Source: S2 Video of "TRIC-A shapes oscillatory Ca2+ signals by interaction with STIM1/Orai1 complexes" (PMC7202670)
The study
The authors express TRIC-A, a channel protein of the endoplasmic reticulum (ER), in human HEK293 cells, which do not make it themselves. They test how it affects calcium signals and store-operated calcium entry, the pathway in which the ER calcium sensor STIM1 and the plasma membrane channel Orai1 work together when ER calcium falls.

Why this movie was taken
It follows TRIC-A tagged with the red fluorescent protein mCherry, expressed without added STIM1, while ER calcium is depleted (in the related figure, with 100 µM carbachol + 30 µM BHQ). The single greyscale panel shows the mCherry signal, which reports where TRIC-A is, not calcium level. Imaging is by TIRF, which shows only a thin layer next to the coverslip. The methods give one image every 5 s at 37°C; 108 frames would be about 9 min if none were skipped. No clock, scale bar or mark of drug addition is visible in the frames supplied.

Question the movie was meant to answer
Does the distribution of TRIC-A near the cell's lower surface change when ER calcium is depleted, and if so how, when and where?

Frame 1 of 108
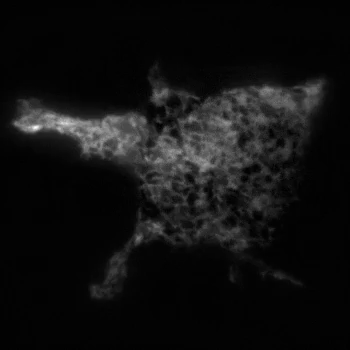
TRIC-A sits in the ER membrane as a trimeric channel, known from other work to pass monovalent cations, mainly potassium. It is thought to balance the charge carried by calcium leaving through release channels. Carbachol acts on muscarinic receptors to generate IP3, which opens ER calcium release channels, while BHQ blocks the SERCA pumps that would refill the store. As the ER empties, STIM1 normally clusters where ER meets plasma membrane and opens Orai1. HEK293 cells carry some STIM1 of their own, so this experiment asks whether TRIC-A also relocates on depletion without extra STIM1.

At the start, TRIC-A is spread through the cortical ER as a continuous network: tubules and small sheets surround dark meshes that hold no labelled ER within the TIRF layer. The network fills the cell body and extends into its processes. The broad process beside the close-up region is the most strongly labelled, probably because ER is packed more densely there or lies closer to the coverslip. I see no widespread discrete puncta of the kind that clustered STIM1 forms at contact sites. This fits a resting, full-store distribution, although calcium is not measured and drug timing is unmarked.

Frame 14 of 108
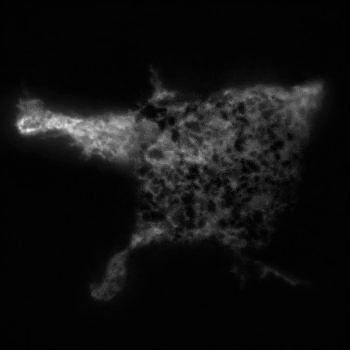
The ER remodels steadily for most of the first minute, then changes abruptly, while TRIC-A stays in its membrane. In the gap between the broad process and the cell body, TRIC-A-labelled tubules shift and reconnect from one time point to the next, and a mesh beside this junction opens and persists. This is probably ordinary ER dynamics: in other cells, motors and growing microtubule ends pull tubules out (PMC7090928).

At about 1:00, at the stated interval, the network pattern changes more in one step than in any step before it. Over the last 10 s, TRIC-A signal in the broad process rises by about a quarter after being flat, outlining its rounded tip, while the central cell body dims slightly and opens into a coarser network. Opposite changes in neighbouring regions argue against a simple change in illumination. ER may be moving into the process or its membrane settling closer to the coverslip there; TIRF brightness alone cannot separate these.

The suddenness could mark solution or drug addition, but a shift in how the cell sits on the glass would look similar. TRIC-A has not gathered into widespread stable puncta.

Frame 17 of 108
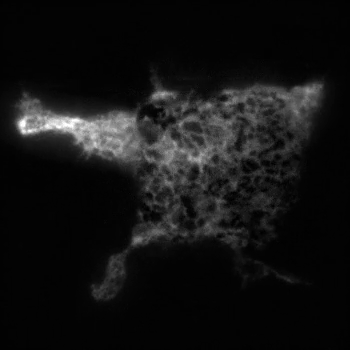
The cortical ER goes on reorganising after the abrupt change, with TRIC-A staying in its membrane. Over about 15 s at the stated interval, the network across the cell body comes to outline rounder, clearer meshes, and many of these then keep their positions, so the burst of change is easing. The broad process keeps brightening, by about 15% more, most strongly at its tip. Where it joins the cell body, a moderately labelled patch dims, probably as ER withdraws or lifts from the coverslip there.

Rounder spaces could mean that tubules are widening or merging into sheets around organelles that exclude ER. A large rise in cytosolic calcium can also reshape the ER, but the effect reported in other cells is breakage of the network into separate vesicles (PMC2668765), and this network stays joined. The sustained brightening of one process could be an early effect of carbachol and BHQ, with cortical ER spreading towards the plasma membrane, yet a change in cell height could look similar. TRIC-A forms no STIM1-like puncta, so nothing yet shows it relocating within the ER.

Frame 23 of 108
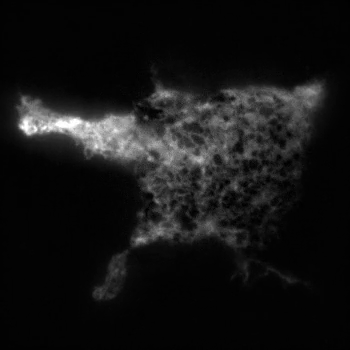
TRIC-A-bearing ER is filling back into the cortical layer over about 30 s at the stated interval. Where the broad process meets the cell body, labelled ER spreads step by step across the dim patch and signal there rises by about a fifth, until the process base joins the central network almost continuously. ER also closes in on the rounded space at the process tip. In the cell body, many of the round meshes give way to smaller, less regular gaps, while the group of elongated meshes near the junction persists, perhaps held open by organelles that exclude ER.

After the earlier burst, the network keeps remodelling at roughly its starting pace. Denser ER could reflect tubules branching or spreading into sheets, or cortical ER settling closer to the membrane; in HeLa cells, emptying the store increased cortical ER (PMC4406124), so this may be an early depletion response. A small bright spot appears midway in the dark gap by the junction and persists, but one spot could be a tubule tip. TRIC-A still shows no widespread clustering.

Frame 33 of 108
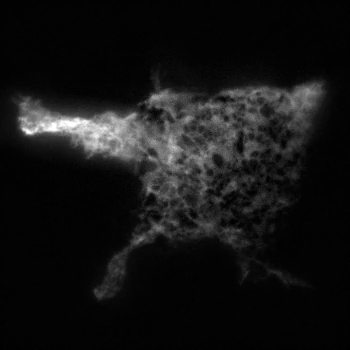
The cortical ER is subdividing its open spaces and building linear strands, with TRIC-A still spread along the membrane. Over about 50 s at the stated interval, labelled tubules cross the elongated meshes near the broad process, leaving a cluster of smaller ones. This weakens my earlier guess that organelles held those meshes open; the single round space deeper in the cell body keeps its place and is a better candidate. A strand beside the junction strengthens and persists, while another running through the central cell body forms and then fades, probably as ER is pulled along microtubules and released.

ER also fills the narrow neck of the shorter thick process, linking it continuously to the cell body, by extending there or settling closer to the coverslip.

The bright spot in the junction gap is no longer distinct, favouring a passing tubule tip. Without lasting, widespread puncta, TRIC-A shows no STIM1-like clustering, although drug timing remains unknown.

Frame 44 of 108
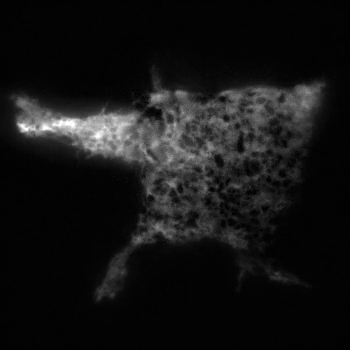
TRIC-A-bearing ER keeps rearranging while a few sites stay fixed over the next 55 s or so at the stated interval. At the upper edge of the junction, ER withdraws early from a patch that was only partly open, leaving a single clear gap that persists. Beside it, tubules enclose a new narrow mesh, probably by fusing. The strand beside the junction that I called persistent gives way to an oblique one, which then weakens, so it was another passing track. The rounded space and a nearby slit-like space in the cell body hold their places throughout, supporting organelles that exclude ER.

In the broad process, TRIC-A signal builds in a mid-length patch and lasts, though the process as a whole gets no brighter, so ER is probably redistributing within it. Late on, a small bright patch appears just inside the upper cell edge, shifts onto the edge, and is still bright at the end. This mobility suits a moving piece of ER better than a fixed contact site. TRIC-A remains a network without widespread stable puncta, so it shows no STIM1-like response to depletion.

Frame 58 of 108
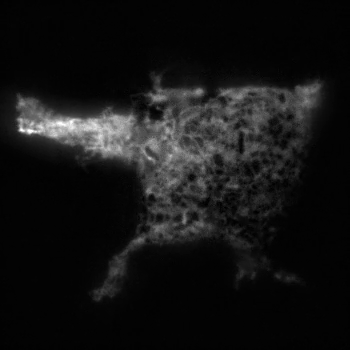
TRIC-A-bearing ER packs more densely into the cortical layer on one side of the cell over about 70 s at the stated interval, while thinning elsewhere. In the cell body just below the broad process, tubules or small sheets progressively fill the cluster of round meshes. ER could be growing into this area or settling closer to the plasma membrane; depletion could promote the latter, but a local change in cell height would look similar.

Late in the interval, ER withdraws or lifts at the upper junction, opening a cleft beside the fixed gap. The narrow mesh at the junction survives with a brighter rim, and the slit-like space holds its place. In the thin lower process, the ER signal loses its continuity, leaving an isolated distal segment, probably because the middle thins or lifts out of the TIRF layer.

The mid-length patch that seemed to last in the broad process has dispersed, so it was transient. A bright spot at the upper cell edge flares and largely fades, unlike stable STIM1 clusters. TRIC-A remains a network.

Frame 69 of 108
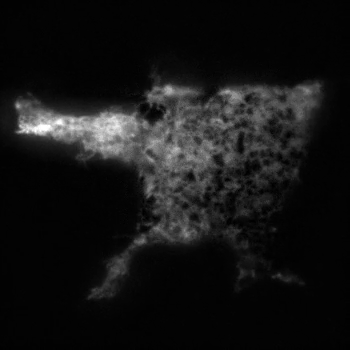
TRIC-A-bearing ER is shifting from fine tubules toward a denser, patchier layer over about 55 s at the stated interval. In the cell body below the broad process, thin arcs and ring-like meshes gradually give way to broader labelled patches with small holes. Near the lower margin, a short bright strand lengthens and brightens for about 40 s, then shortens within 10 s or so to a spot that begins to fade, as ER fills much of a row of round meshes around it. The strand was probably ER drawn along a microtubule and then released. Tubules may be merging into sheets, or cortical ER may be spreading closer to the plasma membrane, as store depletion can cause in other cells (PMC4406124). The slit-like space and junction gap stay sharply bounded, so focus drift alone is a weaker explanation.

At the upper junction, the cleft clears of ER, and the strand separating it from the fixed gap breaks near the end, merging the two. The base of the broad process becomes more evenly filled. This coarsening is the ER itself changing shape: TRIC-A still shows no widespread, stable STIM1-like puncta, and drug timing remains unknown.

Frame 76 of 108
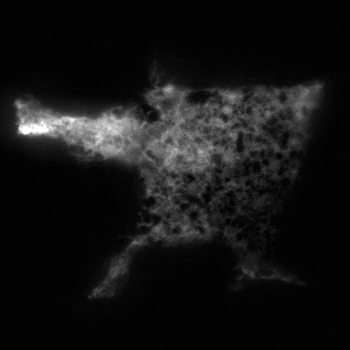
The ER is dividing into two textures while TRIC-A stays spread through it. Over about 35 s at the stated interval, labelled membrane holds a dense patch in the cell body beside the broad process. Below it, ER thins step by step into a dimmer, open network with clear round meshes. Sheets there may be giving way to tubules, or ER may be lifting from the coverslip. The earlier trend toward a denser layer is therefore reversible and not cell-wide, which weakens it as a depletion response.

ER closes much of the junction gap from the process side, while near the upper cell edge it comes to enclose an oval space late on. In the thin lower process, a labelled strand rejoins the distal segment early and persists, so that isolation was temporary. The lower corner of the process tip brightens progressively, probably from ER packing or closer apposition. This is one broad accumulation, and widespread STIM1-like puncta remain absent.

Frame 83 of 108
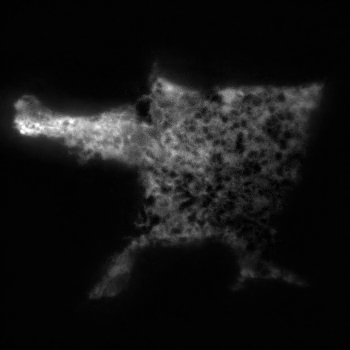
The ER is turning over its junctions within seconds, and TRIC-A still follows the membrane rather than gathering at fixed sites. Over about 35 s at the stated interval, the junction gap that ER had been closing reopens. A labelled tubule then crosses it and splits it in two, and late on ER fills the lower half and arcs around the outer side of the remaining round space. So the earlier closure was temporary.

At the upper cell edge, the thin labelled rim around the oval space persists until nearly the end. It is then lost as ER occupies much of that space and the edge becomes more concave, perhaps because the cell margin pulled inward. Nearby, a small ring of ER sharpens and persists, while the slit-like space holds its place.

The compact accumulation at the process tip loosens into a grainy band, and ER comes to outline a rounded upper lobe. The grains are confined to the tip and may be packed tubules; cell-wide STIM1-like puncta remain absent.

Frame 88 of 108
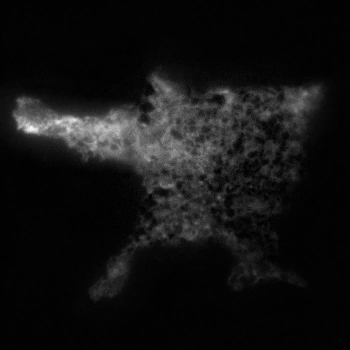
The ER changes abruptly across the whole cell at the last time point, after about 20 s of gradual remodelling at the stated interval. During the gradual phase, tubules cross the junction gap and ER thins beneath the upper cell edge, opening elongated spaces. Then, in one step, the bright accumulation at that edge is lost, the junction gap breaks into smaller spaces, ER fills much of the process tip's upper lobe, and the thin lower process gains a looped network. The cell dims by about an eighth and its texture becomes finer, with less distinct tubules.

This single step changes the network about as much as 75 s of the preceding remodelling did, so skipped time, perhaps around a solution change, is a strong candidate. A rapid drug response is possible, and a focus shift could also soften the network. The slit-like space tilts and its outline blurs, but it remains in almost the same place, so whatever excludes ER there has probably stayed.

A few small bright points appear in the lower cell body, but they are sparse and just seen once. TRIC-A remains mainly a network, and whether they become stable puncta is the test.

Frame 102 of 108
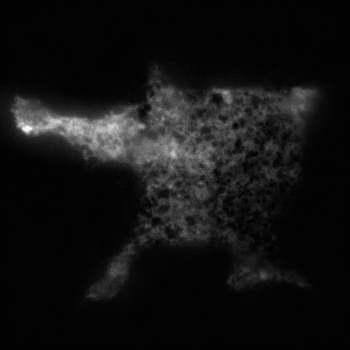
The ER keeps remodelling gradually over about 70 s at the stated interval, and TRIC-A remains spread along it. The sparse bright points in the lower cell body do not become a lasting, cell-wide set of puncta, so they fail the test for STIM1-like clustering. Instead, TRIC-A-bearing ER builds a modestly brighter patch where the broad process meets the cell body, with a compact spot in it at the end. This could be packed membrane or closer apposition to the coverslip; a single contact site cannot be excluded.

At the upper cell edge, ER spreads into a bright strip midway, then withdraws, leaving a rim around a rounder space. A bright body flashes once in the junction gap and is gone 5 s later, and a strand closes the gap's outer side at the end. The slit-like space, tilted and shorter than before, still keeps its place, which fits an anchored organelle or adhesion better than a passing gap. In the lower cell body, meshes become rounder late on. Behind its tip, the broad process narrows, perhaps as its margin retracts. Whatever caused the abrupt change, TRIC-A shows no sustained relocation after it.

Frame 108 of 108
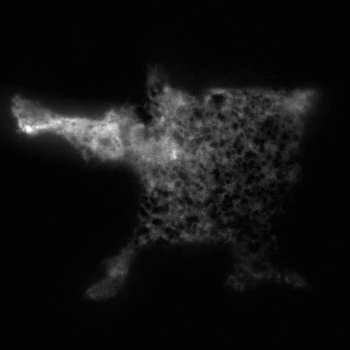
The ER ends the movie still remodelling, with TRIC-A spread through a continuous cortical network. Over about 30 s at the stated interval, the compact spot beside the broad process first blurs into a wide patch, then narrows into a bright streak along the inner border of the dense ER. That changing shape suits a fold or stack of membrane better than the fixed contact site I left open, though close apposition could still brighten it.

The strand across the junction gap is lost almost at once, and ER then withdraws or lifts below it, deepening the notch. A dimmer band comes to separate the process from the dense patch. Labelled meshes across the cell body become clearer, while ER thins in the lower process.

Without added STIM1, TRIC-A shows no sustained, cell-wide clustering at any point. In the paper's companion movie, where STIM1 is coexpressed, both STIM1 and TRIC-A gather into many lasting puncta, so such clusters would have been visible here. If the store was depleted as intended, TRIC-A alone did not follow it into STIM1-like puncta, but this movie shows neither calcium nor drug timing.

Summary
TRIC-A lies in the ER membrane, where other work suggests its potassium flow helps balance the charge of calcium release. Carbachol opens release channels through IP3 and BHQ blocks SERCA refilling, so together they should empty the store. Times assume 5 s per image.

At the start, TRIC-A filled a continuous cortical network extending into the cell's processes. At about 1:00 (frames 12 to 14) the network changed abruptly: the broad process, flat until then, brightened by about a quarter in 10 s and by about half by 2:00 (frame 25), while the central body first dimmed slightly. ER then joined the process to the body almost continuously. It packed densely beside the process by about 4:45 (frame 58), but around 6:15 (frame 76) part of the body had reopened into meshes.

Near 7:15 (frame 88) texture changed in one step across the cell and signal fell by about an eighth, then gradual remodelling resumed. A dense patch at the process base remained at about 8:55 (frame 108). TRIC-A followed the ER's shape throughout.

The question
The movie answers this largely for clustering: TRIC-A without added STIM1 formed no sustained, cell-wide puncta. Small bright spots did not increase from start to end. In the companion movie with STIM1 coexpressed, STIM1 spots rose about fivefold and TRIC-A spots nearly doubled, mostly between frames 60 and 90, so the same test detects clustering when it happens. This suggests TRIC-A depends on abundant STIM1 to gather at these sites, though it compares one cell with one cell.

What did change was where TRIC-A-bearing ER lay near the surface, chiefly in the broad process from about 1:00. That sudden, lasting rise is the best candidate for a response to the drugs, but drug addition is unmarked and calcium unmeasured, so "when" stays open. TIRF alone cannot separate more ER from ER closer to the membrane.

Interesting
First, the brightening at about 1:00 was confined mainly to one process. Store depletion can enlarge cortical ER in other cells (PMC4406124), so this could be an ER response carried by the cell's own STIM1; a change in how the cell sat on the glass could look the same. I am confident of the change, not its cause. Record the moment of drug addition, add a membrane marker and a calcium indicator, and compare vehicle.

Second, the step at frame 88 equals about 75 s of ordinary remodelling here. Skipped time is my leading explanation, with a focus shift, a disturbance or a rapid response also possible. Saved timestamps and focus readings would settle it.

Third, a slit-like, ER-free space held its place from about frame 17, while meshes around it turned over. It tilted and shortened at frame 88 but stayed almost where it was. It could be a mitochondrion or a focal adhesion excluding ER; I am fairly sure it was stable but unsure what filled it. Label mitochondria and paxillin in the same cell.

